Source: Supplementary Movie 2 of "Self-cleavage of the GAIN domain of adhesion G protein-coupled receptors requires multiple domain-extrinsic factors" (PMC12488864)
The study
The authors use human HEK293T cells to study self-cleavage of the extracellular GAIN domain of the adhesion receptor ADGRE2/EMR2 (E2), and how it relates to the receptor's synthesis and transport inside the cell.

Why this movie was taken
It is part of setting up the RUSH (Retention Upon Selective Hook) assay for this receptor. Cells transiently express wild-type, cleavage-competent full-length E2 fused to a streptavidin-binding peptide and eGFP, designed to be held by a streptavidin hook localised to the endoplasmic reticulum. Biotin (40 µM) competes for the hook and is added to free the receptor. Purple/magenta: receptor (eGFP signal). Green: Golgi marker (CellLight Golgi-RFP, BacMam 2.0). Cyan: nuclei (Hoechst 33342). Not every cell carries the receptor or the Golgi marker. Single-panel live confocal view, one frame every 5 min, clock running from 0 to 160 min; the Z-plane was adjusted. Brightness and contrast were adjusted digitally. Scale bar 10 µm.

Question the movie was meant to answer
Where is the receptor in the cell, relative to the Golgi marker and other parts of the cell, and does this change over time after biotin is added?

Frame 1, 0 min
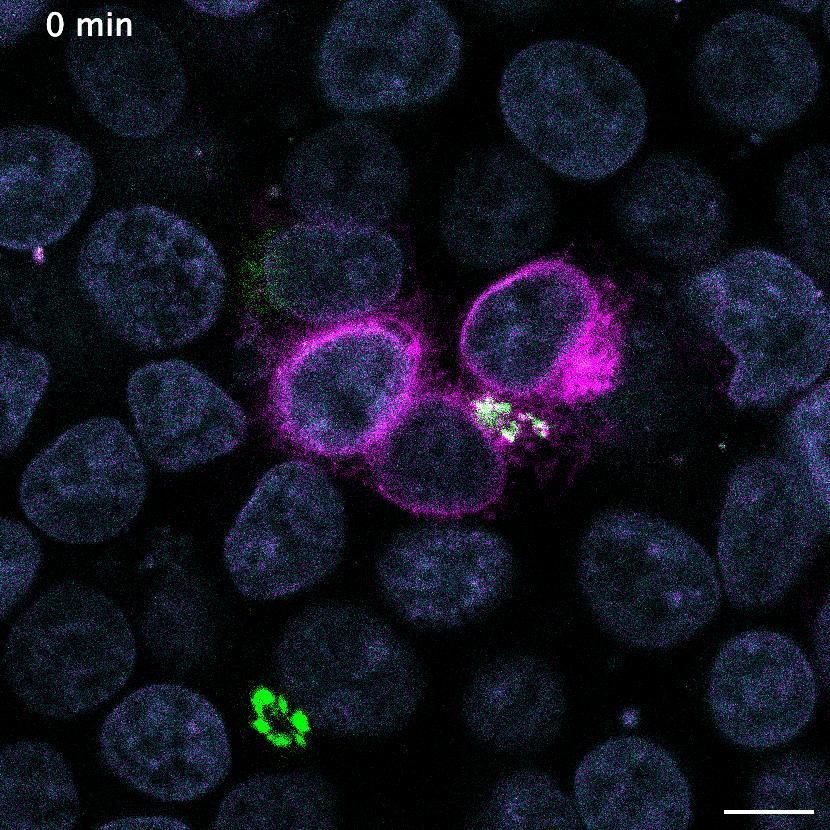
HEK293T cells here make E2, an adhesion receptor that enters the ER membrane during synthesis, folds there, and would normally move by COPII carriers through the Golgi to the plasma membrane. Known work places GAIN-domain self-cleavage early in this route, but eGFP reports only location, not cleavage. The streptavidin hook holds E2 in the ER by its binding peptide; biotin should displace the peptide and release a near-synchronous wave of receptor, whose path can be timed against the Golgi marker.

At clock zero, most receptor sits in the ER. In three neighbouring cells it outlines the nucleus, as expected because the outer nuclear membrane is continuous with the ER, and it extends into the cytoplasm as a dense mass in one cell and a fine meshwork in another. No clear plasma-membrane outline is visible, so retention looks largely effective.

It is not complete, however: beside the nucleus of the most weakly expressing cell, receptor already overlaps the Golgi marker. A receptor-negative cell with a brighter Golgi shows no eGFP there, arguing against bleed-through. Some E2 has probably escaped the hook, or left just after biotin was added. That cell offers the clearest Golgi reference; its two brighter neighbours show no obvious marker.

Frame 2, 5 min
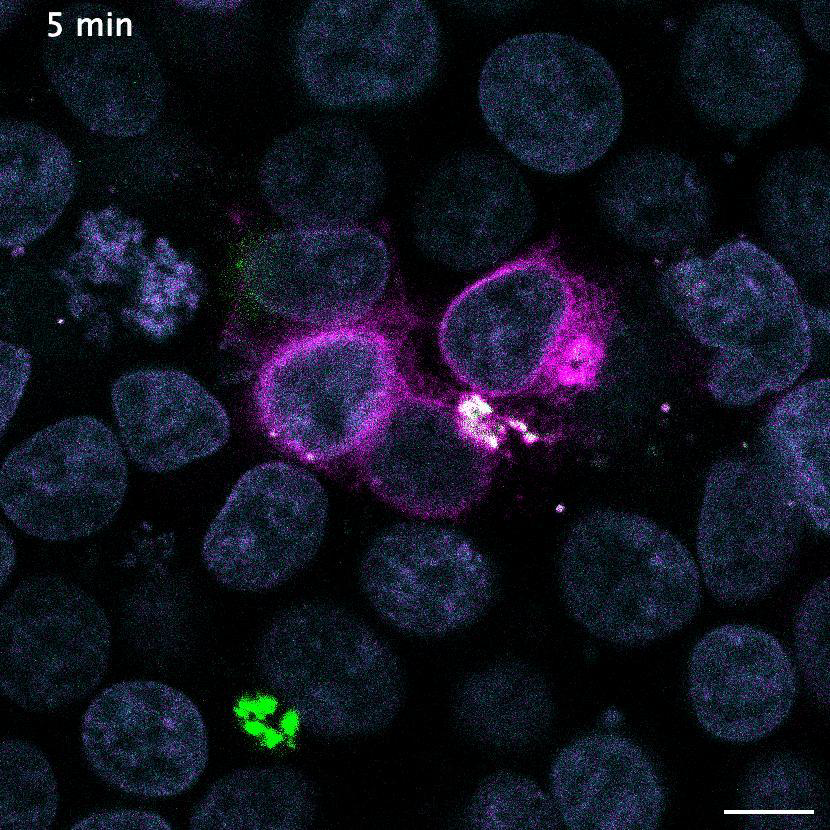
E2 appears to be leaving the ER and concentrating in the Golgi within five minutes. In the weakly expressing cell, receptor now fills nearly the whole marked Golgi, where the overlap was patchy before, while its nuclear-envelope rim and cytoplasmic meshwork have faded. The receptor-negative Golgi still shows no eGFP, so bleed-through remains unlikely. This speed fits biotin displacing the hook and COPII-dependent export carrying receptor already folded and waiting at ER exit sites, though the focal plane also shifted.

In the brightest neighbour, the diffuse mass beside the nucleus has resolved into a compact, ring-like cluster with weaker ER around it. This is probably receptor gathering at its Golgi, but only a few faint foci in the marker channel lie there, too sparse to confirm it. The third cell keeps a strong ER rim and shows no sign of emptying. The few bright puncta at its edge give signal in several channels, so they are more likely autofluorescent lysosomes than E2 carriers. None of the cells shows a clear surface outline.

Separately, a receptor-negative neighbour has entered mitosis: its chromatin has condensed and lost its smooth nuclear boundary.

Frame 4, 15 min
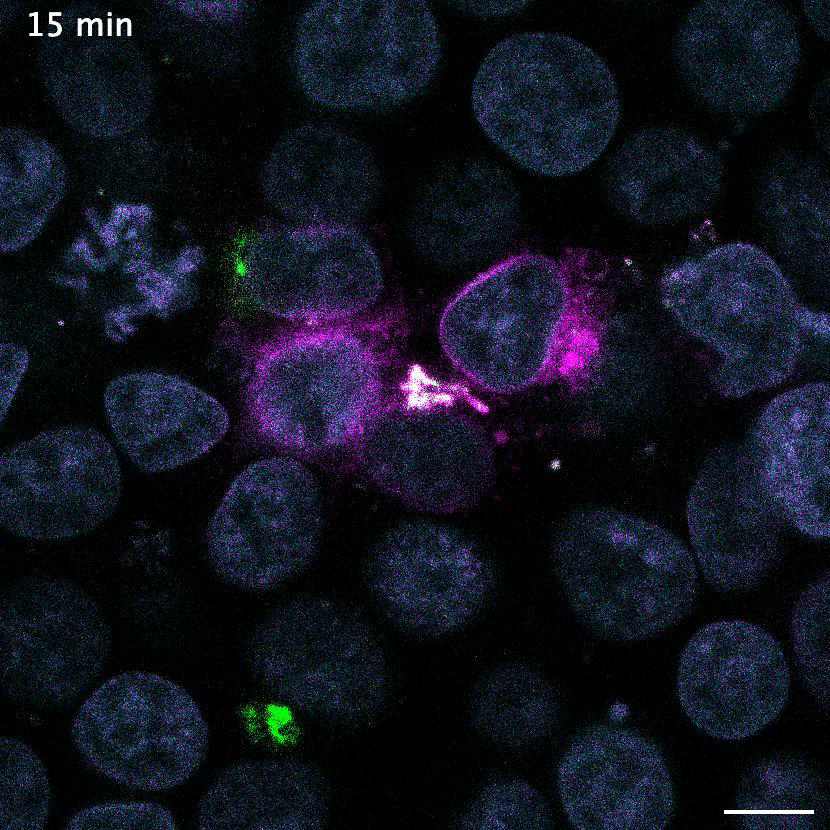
E2 stays concentrated in the Golgi of the weakly expressing cell, while its ER supply runs down: receptor and marker overlap almost throughout the ribbon at about the level reached by 5 min, as the nuclear-envelope rim thins further. Arrival and exit may now roughly balance, although the near-saturated signal could hide further filling. The ribbon reshapes and shifts along the nucleus, probably through Golgi movement plus the focus change. Beside it, a receptor-positive punctum lacks the marker, first at 10 min and again now. It could be a carrier leaving the Golgi, though an incoming carrier or endosome would look the same.

The brighter cells empty more slowly, perhaps because more receptor competes for export or because biotin acts unevenly: in HeLa cells, 40 µM biotin does not release RUSH cargo immediately in every cell (PMC12708715). One keeps its sharp nuclear rim and juxtanuclear cluster, now smaller and less ring-like, with small round profiles in the nearby cytoplasm. The other's rim has become fainter and more diffuse, partly because the section now grazes its nucleus. No cell shows a clear surface outline, so delivery there remains undetected.

The mitotic neighbour's chromosomes have separated into thread-like arms around a clear centre, consistent with prometaphase.

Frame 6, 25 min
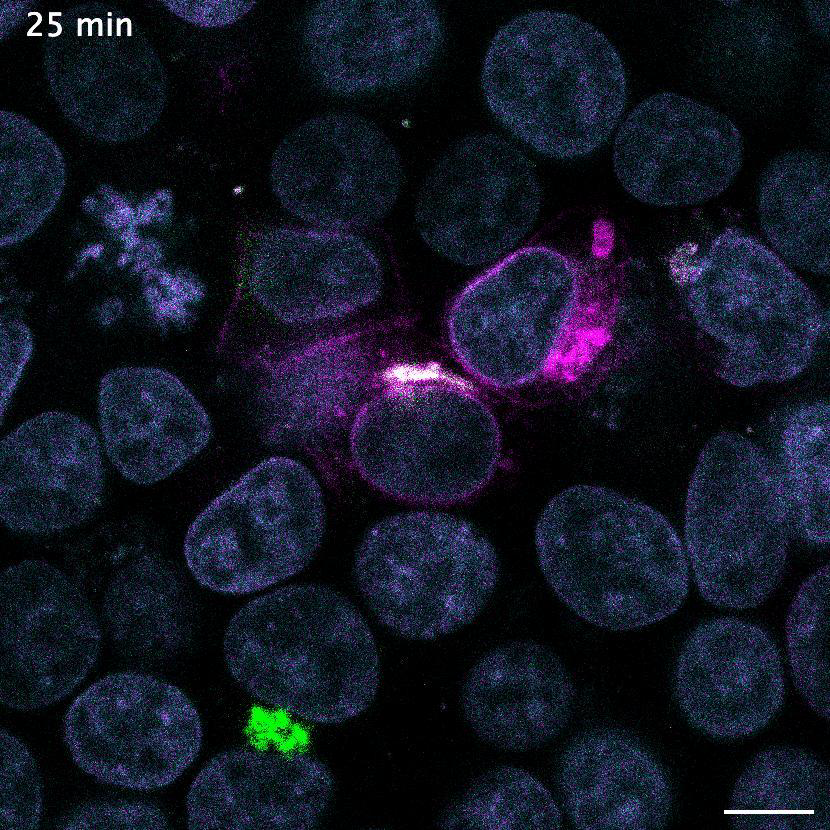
E2 remains concentrated in the Golgi, and the first hints of surface delivery appear. In the weakly expressing cell, receptor still overlaps the marker along a ribbon now seen as a cap on the nucleus. Its nuclear rim is sharp again after the refocus between 20 and 25 min, so the ER depletion I described earlier was probably partly a focus effect and some E2 remains there.

The same refocus removes the third cell's nucleus and ER rim from the section, leaving only a diffuse receptor haze, so its export can no longer be followed. Next to it, on the side facing the mitotic cell, a neighbour with its own marked Golgi gains a faint receptor outline. At 20 min that Golgi is in focus and shows no matching receptor concentration, so this cell either carries little E2 or is outlined partly by a neighbour's membrane.

In the bright neighbour, the juxtanuclear receptor dims at 20 min and is a compact, lobed mass at 25 min, as expected for Golgi cargo moving through focus, though unmarked. The nuclear rim persists, so export is incomplete. A separate rod-shaped receptor body near the cell edge could be a Golgi fragment, stacked ER or a large carrier.

Thin receptor lines along some cell borders may be plasma membrane, but peripheral ER cut edge-on in the new plane could look similar.

The mitotic chromosomes held an open ring at 20 min, then appear as irregular clusters, without a clear metaphase plate.

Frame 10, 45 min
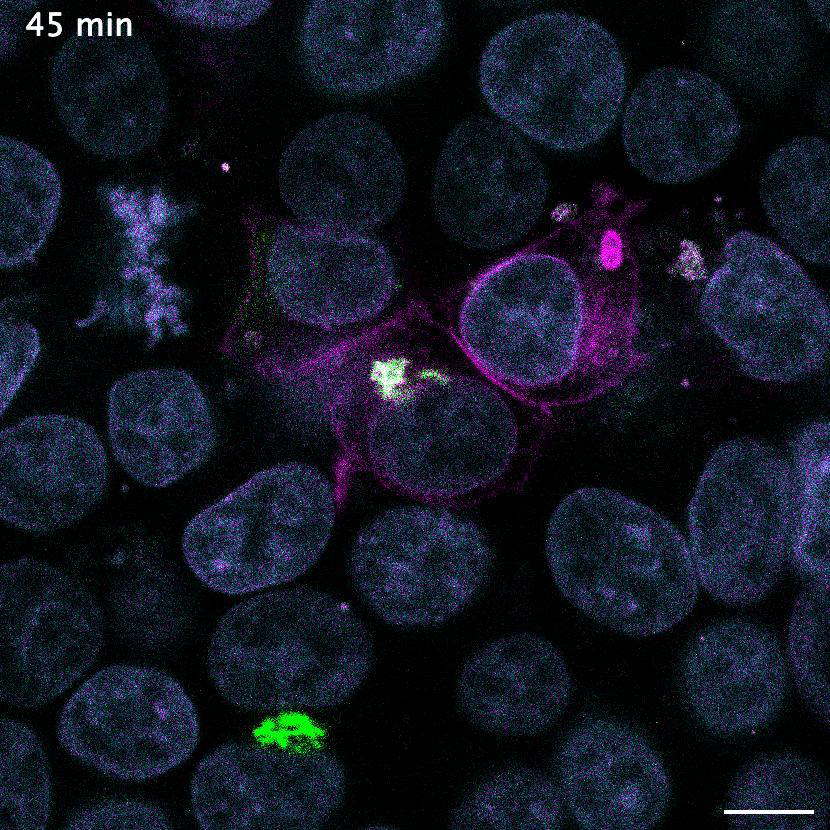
E2 is now moving on from the Golgi to the plasma membrane. In the bright neighbour, the juxtanuclear mass is strong until 30 min, fades by 35 min and is only a diffuse haze by 40–45 min. Over the same period receptor outlines the cell, including the border with the weakly expressing cell and irregular protrusions on the far side. This persistence makes plasma membrane the better reading of the thin lines I was unsure of at 25 min. Both cells' nuclear rims also look weaker by 45 min, as expected when the ER pool drains, although focus still contributes.

In the weakly expressing cell, the Golgi cap gathers into a compact mass plus a short strand. Receptor still overlaps it, but the receptor signal there drops by about a quarter from 25 to 45 min while the marker holds steady, suggesting that exit is overtaking arrival. A receptor-positive strand also appears at this cell's outer edge, probably a membrane process.

The rod-shaped body dims at 40 min and is bright again at 45 min, so it is moving through focus rather than draining like Golgi; an ER-derived stack or aggregate is possible.

The mitotic chromosomes have gathered into a rough plate, with some still straggling.

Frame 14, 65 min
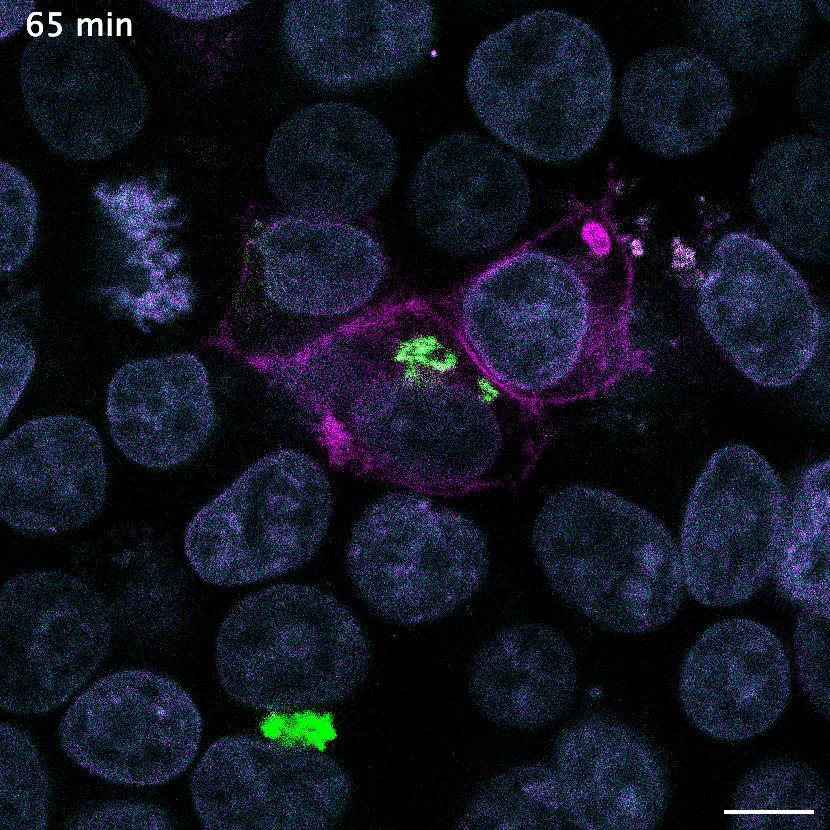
E2 has now largely left the Golgi and resides mainly at the cell surface. In the weakly expressing cell, receptor at the Golgi keeps falling from 45 to 65 min, to roughly 40% of its 25 min signal, leaving mostly marker. The Golgi marker itself holds steady, so this is cargo leaving rather than Golgi disassembly. Receptor along the cell borders holds or brightens slightly, arguing against simple eGFP bleaching. The wave has probably passed, with post-Golgi carriers delivering E2 faster than the depleted ER supplies more.

The thin receptor strand seen earlier at this cell's outer edge thickens from 55 min into a dense patch, probably folding or ruffling membrane, though clustered carriers could look similar. At 55 min it lies just outside a curved cell border, so part of it may belong to the overlapping third cell. The Golgi's short strand separates from the main mass and moves along the nucleus toward the bright neighbour.

That neighbour keeps a sharp outline and only a weak nuclear rim. Its rod-shaped body dims between 50 and 60 min, then is bright again, probably from focus, so it still looks like a retained store.

The mitotic chromosomes form a fuller plate with fewer stragglers, but no anaphase yet.

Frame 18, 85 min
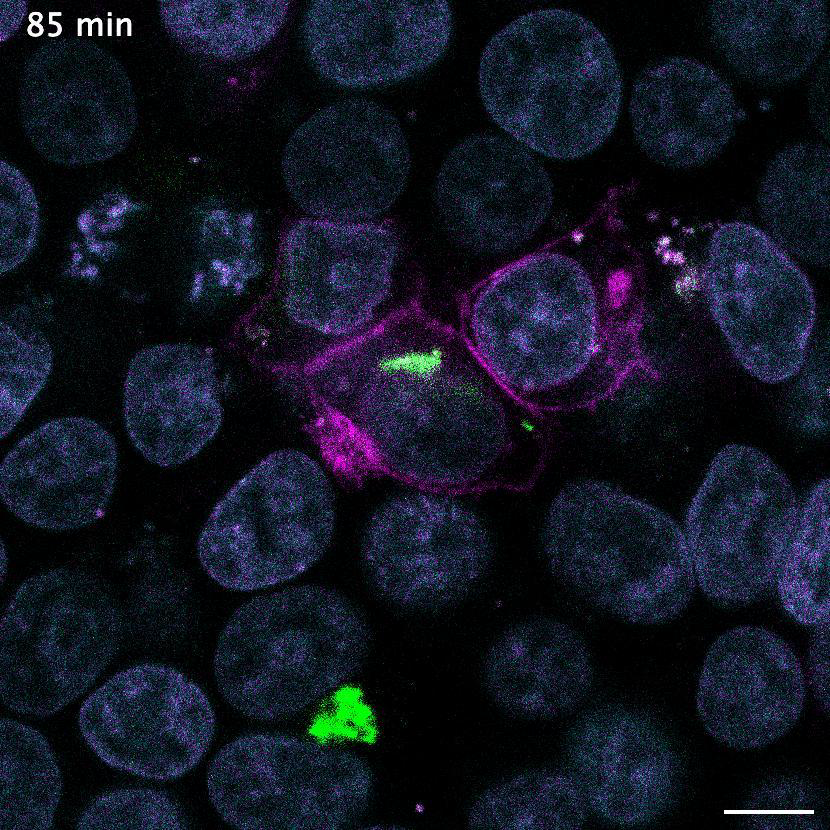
E2 now looks close to a post-wave state, with most receptor held at the plasma membrane. The weakly expressing cell's borders with its receptor-positive neighbours stay sharply outlined. Receptor in its Golgi, now a compact bar with small fragments along the nucleus, stops falling and levels off above the surrounding cytoplasm and well above the receptor-negative Golgi. A small flow of E2 therefore probably continues, from residual ER stock, new synthesis or recycling. The dense patch at this cell's edge narrows at 75–80 min, then looks broader and mesh-like at 85 min. That favours ruffled or folded membrane seen at an angle, although endosomes clustered just beneath it remain possible.

In the bright neighbour, a granular cluster bright in several channels occupies the place of the rod-shaped body at 70 min, suggesting autofluorescent lysosomes passing through the section there. A receptor-only body is faint and diffuse nearer the nucleus at 75–80 min and compact again at 85 min. It is probably the same rod moving in and out of focus, so dispersal is not shown.

The receptor-negative mitotic cell enters anaphase: its plate broadens at 80 min, perhaps by tilting or early separation, and by 85 min two chromosome sets lie about 14 µm apart, as expected once cohesin is cleaved and the spindle elongates.

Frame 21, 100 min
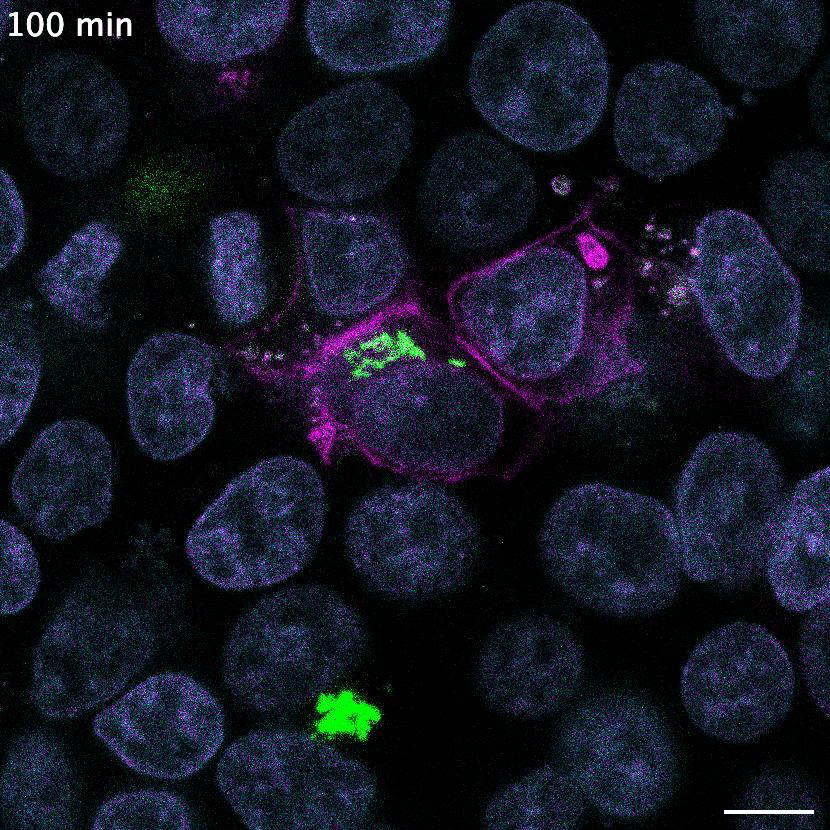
E2 stays mainly at the plasma membrane, with no sign of a second wave through the Golgi. In the weakly expressing cell, the Golgi bar opens into a perforated ribbon from 90 min, yet it carries mostly marker and the same low level of receptor, so transit remains low. The dense patch at this cell's edge narrows to a tapered projection, which favours folded, mobile membrane over clustered endosomes.

The bright neighbour's rod-shaped body is compact and bright throughout 90–100 min and gives receptor signal only, unlike the granules near it. That supports focus as the cause of its earlier dimming and a retained E2 store as the better reading. Small puncta become clearer in the receptor-outlined cell beside the dividing one. They might be endosomes, but similar ones near a receptor-negative nucleus show signal in several channels, suggesting autofluorescent lysosomes.

The mitotic cell reaches telophase: its chromosome sets fuse into smooth-edged masses about 17 µm apart, probably as nuclear envelopes reform. Diffuse Golgi marker brightens nearby, possibly its reassembling Golgi or an out-of-focus neighbour's.

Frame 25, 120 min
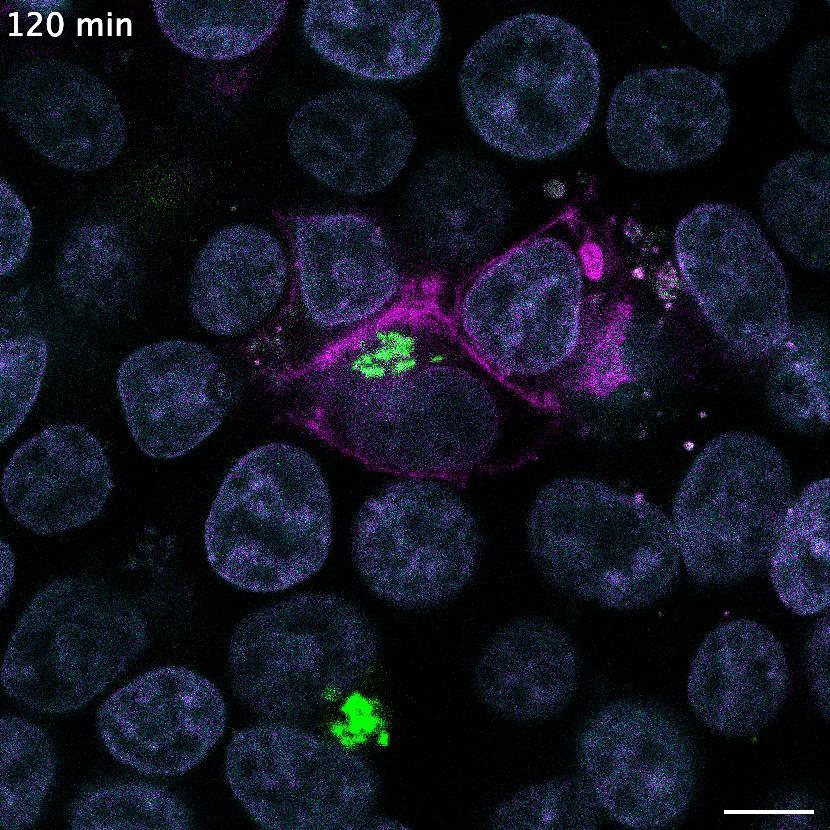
E2 remains mainly at the plasma membrane, and what changes now is mostly the membrane itself. Where the weakly expressing cell meets its two receptor-positive neighbours, receptor concentrates in a dense patch at 105–110 min, narrows by 115 min and spreads along the border by 120 min. Meanwhile the older patch at that cell's outer edge flattens. The dense patch appears within one 5 min step, together with a broad receptor patch on the bright neighbour's far side and a differently shaped section of its nucleus, so the first appearance is probably partly a new focal plane through tilted membrane. The later narrowing and spreading suggests actin-driven folding or ruffling rather than new delivery, although focus or clustered endosomes could contribute.

The same cell's Golgi breaks into separate-looking pieces, probably a ribbon cut in section, and still carries mostly marker, so there is no second wave. The bright neighbour's rod-shaped body persists, consistent with retained E2.

The divided cell enters interphase: one daughter's narrow chromatin mass becomes oval by 110 min and a round, textured nucleus by 120 min, as expected when chromatin decondenses and nuclear import swells it. Its sister also rounds but blurs, probably below or above focus. The nearby diffuse Golgi marker does not sharpen into a ribbon, weakening my suggestion of Golgi reassembly.

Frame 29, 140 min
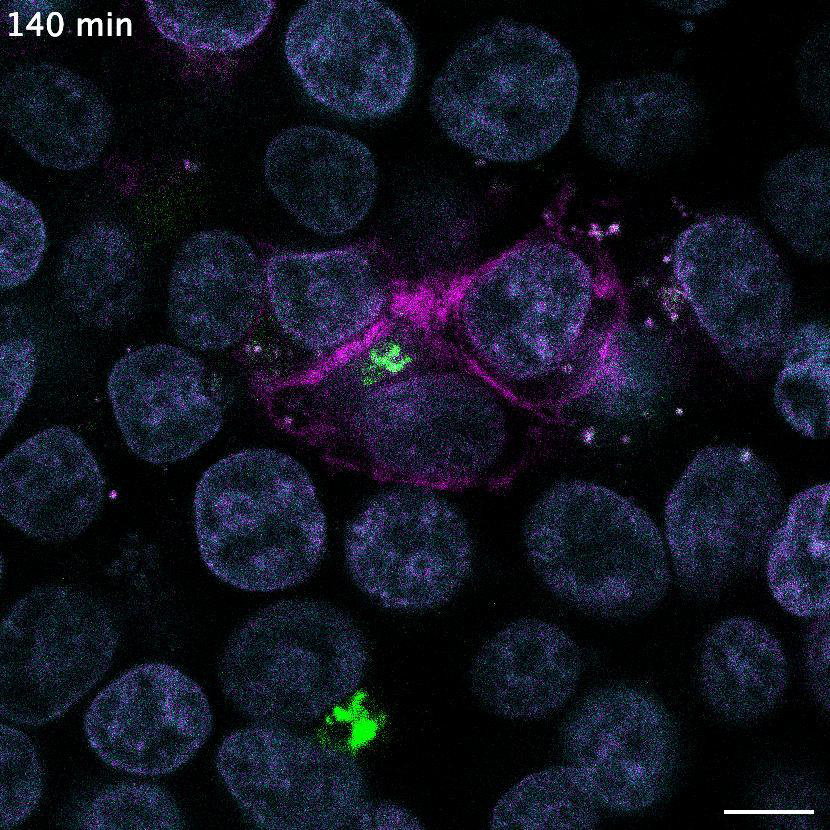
E2 remains mainly at the plasma membrane, where the contact between the three receptor-positive cells keeps remodelling. Receptor there gathers into a dense mass by 130 min, then loosens into a mesh-like bridge and bright border by 140 min. This repeats the gathering and spreading seen between 105 and 120 min, favouring membrane repeatedly folding and flattening, probably driven by actin, over a steady build-up of newly delivered receptor. Clustered recycling endosomes could still contribute.

On the bright neighbour's far side, the broad receptor patch thins into a curved outline by 140 min. It was probably surface membrane seen obliquely, now drawn in or cut more nearly edge-on.

That cell's rod-shaped body becomes rounder and smaller, then dims sharply at 140 min. Its contents may be dispersing, but earlier dimming reversed, so it may simply have left focus.

The weakly expressing cell's Golgi appears smaller, probably because less lies in section, and still carries mostly marker, giving no sign of renewed bulk transit.

